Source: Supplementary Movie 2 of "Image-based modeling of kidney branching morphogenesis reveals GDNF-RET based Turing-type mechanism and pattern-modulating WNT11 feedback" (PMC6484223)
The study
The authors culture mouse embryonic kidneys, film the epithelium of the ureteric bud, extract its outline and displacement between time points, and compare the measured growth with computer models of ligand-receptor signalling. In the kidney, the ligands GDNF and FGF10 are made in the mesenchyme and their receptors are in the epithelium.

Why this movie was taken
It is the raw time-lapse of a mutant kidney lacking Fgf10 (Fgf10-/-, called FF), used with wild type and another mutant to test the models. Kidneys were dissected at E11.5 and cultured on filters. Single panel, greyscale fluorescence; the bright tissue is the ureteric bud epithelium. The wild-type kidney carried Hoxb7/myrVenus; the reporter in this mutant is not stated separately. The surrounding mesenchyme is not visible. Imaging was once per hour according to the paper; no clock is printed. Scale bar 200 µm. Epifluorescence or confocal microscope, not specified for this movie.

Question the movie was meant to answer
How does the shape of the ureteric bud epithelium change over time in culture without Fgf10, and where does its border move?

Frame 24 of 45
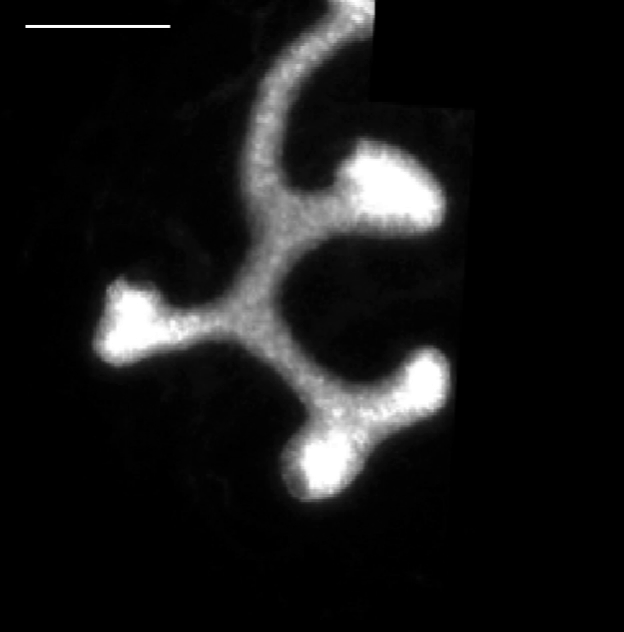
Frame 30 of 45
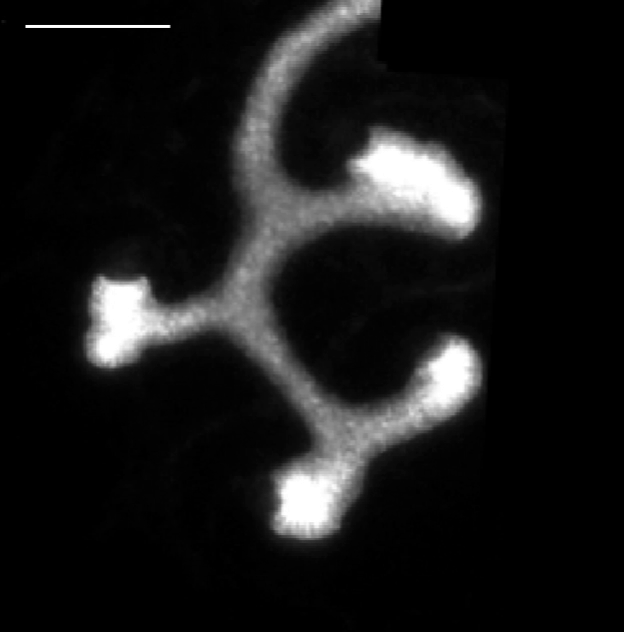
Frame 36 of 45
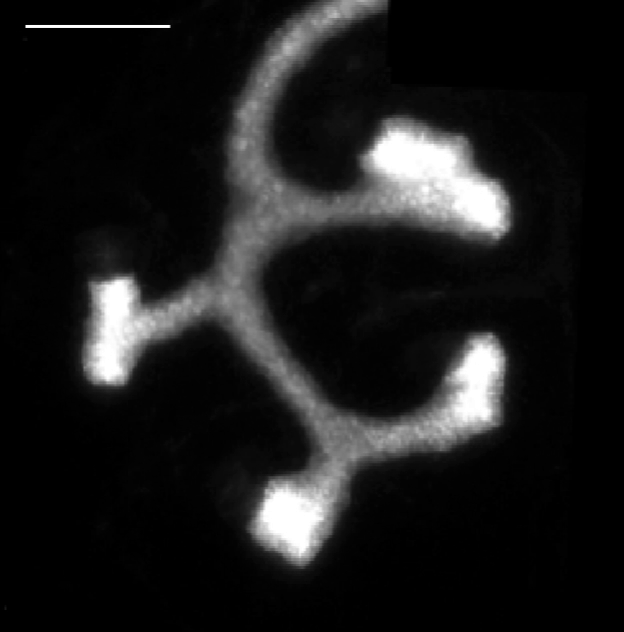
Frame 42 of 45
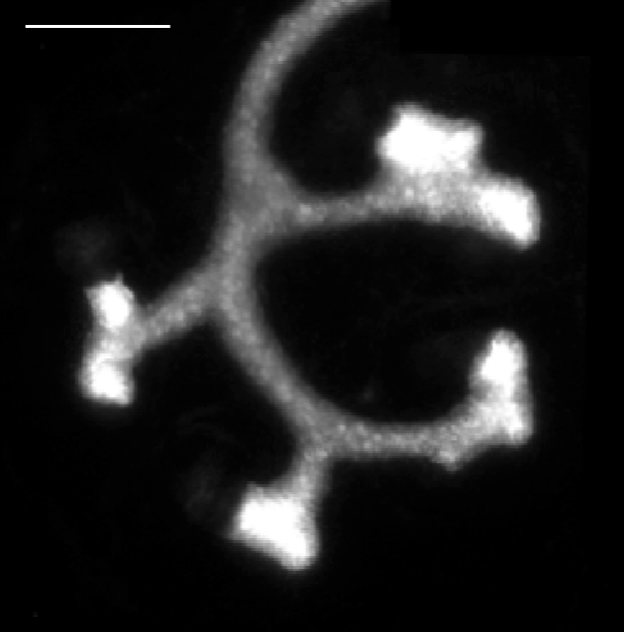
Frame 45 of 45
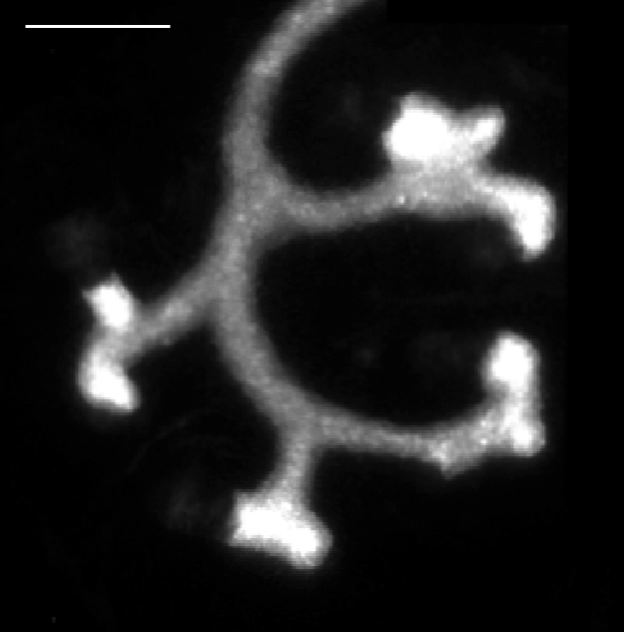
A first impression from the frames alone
The distal fork slides back toward the trunk while both of its arms lengthen. Seen: the tube from trunk to fork stops lengthening near frame 38-39 and then shortens as it bows. The neck of the younger ampulla lengthens and slims, and the older arm gains length between the fork and the bump on its neck. The fork opening changes from a Y toward a side shoot on a smooth arc. Inference: cells may be transferred from the parent tube into the arms, resembling node retraction, at an early stage of culture. Alternatively, tension in the arc or bending out of plane could shorten the projected tube without any cell transfer.

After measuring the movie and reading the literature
One kidney fork slides backward unusually early
In one cultured mouse kidney lacking Fgf10, one fork in the growing duct tree slid about 35 micrometres back along its parent tube during the last seven frames, so that the parent tube became shorter and one arm much longer.

Three tests that the strongest reading needs cannot be run here: following cells, measuring length in depth, and cutting an arm. The one that could be run, repetition, came out against generality: 0 of 2 other kidneys show a clear case.

What is seen is one fork in one Fgf10-/- kidney. The tube from the middle junction to the distal fork grew from 149 µm (frame 19) to about 251 µm (frames 37-38), then fell to 226 µm by frame 44 and 217 µm by frame 45, at all five threshold settings. Both corners of the fork moved about 50 µm trunkward, while the inner wall, the far end of the young ampulla and a bump on the older arm stayed nearly still. The fork slid along an arc of nearly fixed length: junction to bump 394 to 413 µm, fork to bump 148 to 202 µm. The younger arm gained little: its neck slimmed and its bright edge receded from 85 to 100 µm, but fork to tip hardly changed. Bowing is mostly movement of the outer wall.

Of four internodes in this kidney, only this one reverses strongly. One neighbour shortened 5-10% earlier and another 5-7% in the same frames.

The wild type was a useful warning. Skeletons there report a shortening internode, but the overlay shows a broad junction thinning with its proximal corner in place. The FF fork passes that check because both corners move. The FGS fork stays put.

The movement matches 'node retraction' reported by Lindström and colleagues in cultured kidneys. Their filter cultures showed none in the first two days. Here it starts about 37-40 hours into filming. The earlier onset is what remains new, from one fork.

Cause is untested. Parent area and raw brightness did not fall, so shortening with widening is enough and transfer of cells is not required. But widening is local, absent near the middle junction and late near the fork, so part may be the fork's broad base arriving. Tension could drive the movement, since angles drift from frame 28. Tilt of about 30° is less likely because distal landmarks stay.

The paper does not discuss the event in the passages searched. Movie 5 draws displacement at this fork; Fig. 4c stops at 36 h; inward displacement was set to zero for the modelling; Movie 9 and Supplementary Fig. 10 do not address it. Nothing here ties it to Fgf10. More kidneys filmed at 36-60 h with labelled cells would decide.

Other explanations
1. Bending or tension: arms straighten into an arc and pull the fork, without a separate retraction programme (about 27%; could also be the force behind retraction). For: angles drift smoothly from f28, before the reversal; the left-fork internode also shortens slightly. Against pure bending: arc length falls with the chord. Needs a cut; untested.
2. Out-of-plane tilt of the parent (about 8%). For: single projection; constant summed brightness is compatible; 251 to 217 µm needs about 30°. Against: distal landmarks stay while the fork moves. Widening speaks against it only weakly, because the widening is local. Needs z; untested.
3. Measurement artefact: node shift from a changing fork shape, contrast rescaling, drift (about 5%). For: the method can do this. In the wild type the skeleton reports a 136 to 112 µm shortening at one lateral node, yet the proximal corner there stays put in the overlay and only the distal side thins. Also, f44-45 has an unusually large frame difference and area jump. Against, in FF: both corners move about 50 µm, thresholds agree, and 26 µm is already lost by f44.
4. Cell transfer across the fork: compatible, not shown, and not required by area or brightness. These are weak measures because each frame is rescaled (about 2% saturated).

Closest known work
PMC4299504, Lindström et al., Node retraction (opened). Same: E11.5 kidneys in culture (filter culture included), absolute centripetal movement of nodes, shorter stalk, longer arms, narrower angle, often broader basal branches, node-by-node timing, outer nodes included. Differs: no Fgf10 mutant; in their filter cultures set up at E12.5-12.75 no retraction in the first 2 days and weak cases from 2.5 days, and they judge 70 h from E11.5 too early. Here it begins about 37-40 frames (hours, by the paper's interval) after filming began. Their angle closes toward a V; here it only reaches about 92°. Neither follows cells. Left as new: the earlier onset, in one fork.
PMC2797609 (opened by keyword): reduced branching in Fgf10-/-; no node movement in the passages read.
PMC4760680 and PMC12710801 (not opened; search openings): cell movement in ureteric bud tips and trunk narrowing; possible mechanistic relatives.

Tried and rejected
Wild type: skeleton lengths give one shortening internode (136 to 112 µm, f24-42, three thresholds) and a trunk junction separating into two nodes (0 to 77 µm). Checked on contours: the proximal corner stays in place while a broad trifurcation thins, so not counted as a repeat. My automatic proximal-corner readout there hit the edge of its search box and was discarded; the overlay was used. The movie is only 168 px wide.
FGS: fork within about 10 px (about 8 µm at 248 px per 200 µm), f17-44; its stalk leaves the frame, so stalk length is untestable.
Kymograph of texture: no speck could be followed past the fork at one-hour steps.
Trunk-normalised fluorescence: rises then falls (168, 185, 167), confounded by trunk dimming under rescaling; not used as a transfer test.
Skeleton endpoint lengths jump with ampulla shape.
Other reports of early node movement: searches returned only Lindström et al..

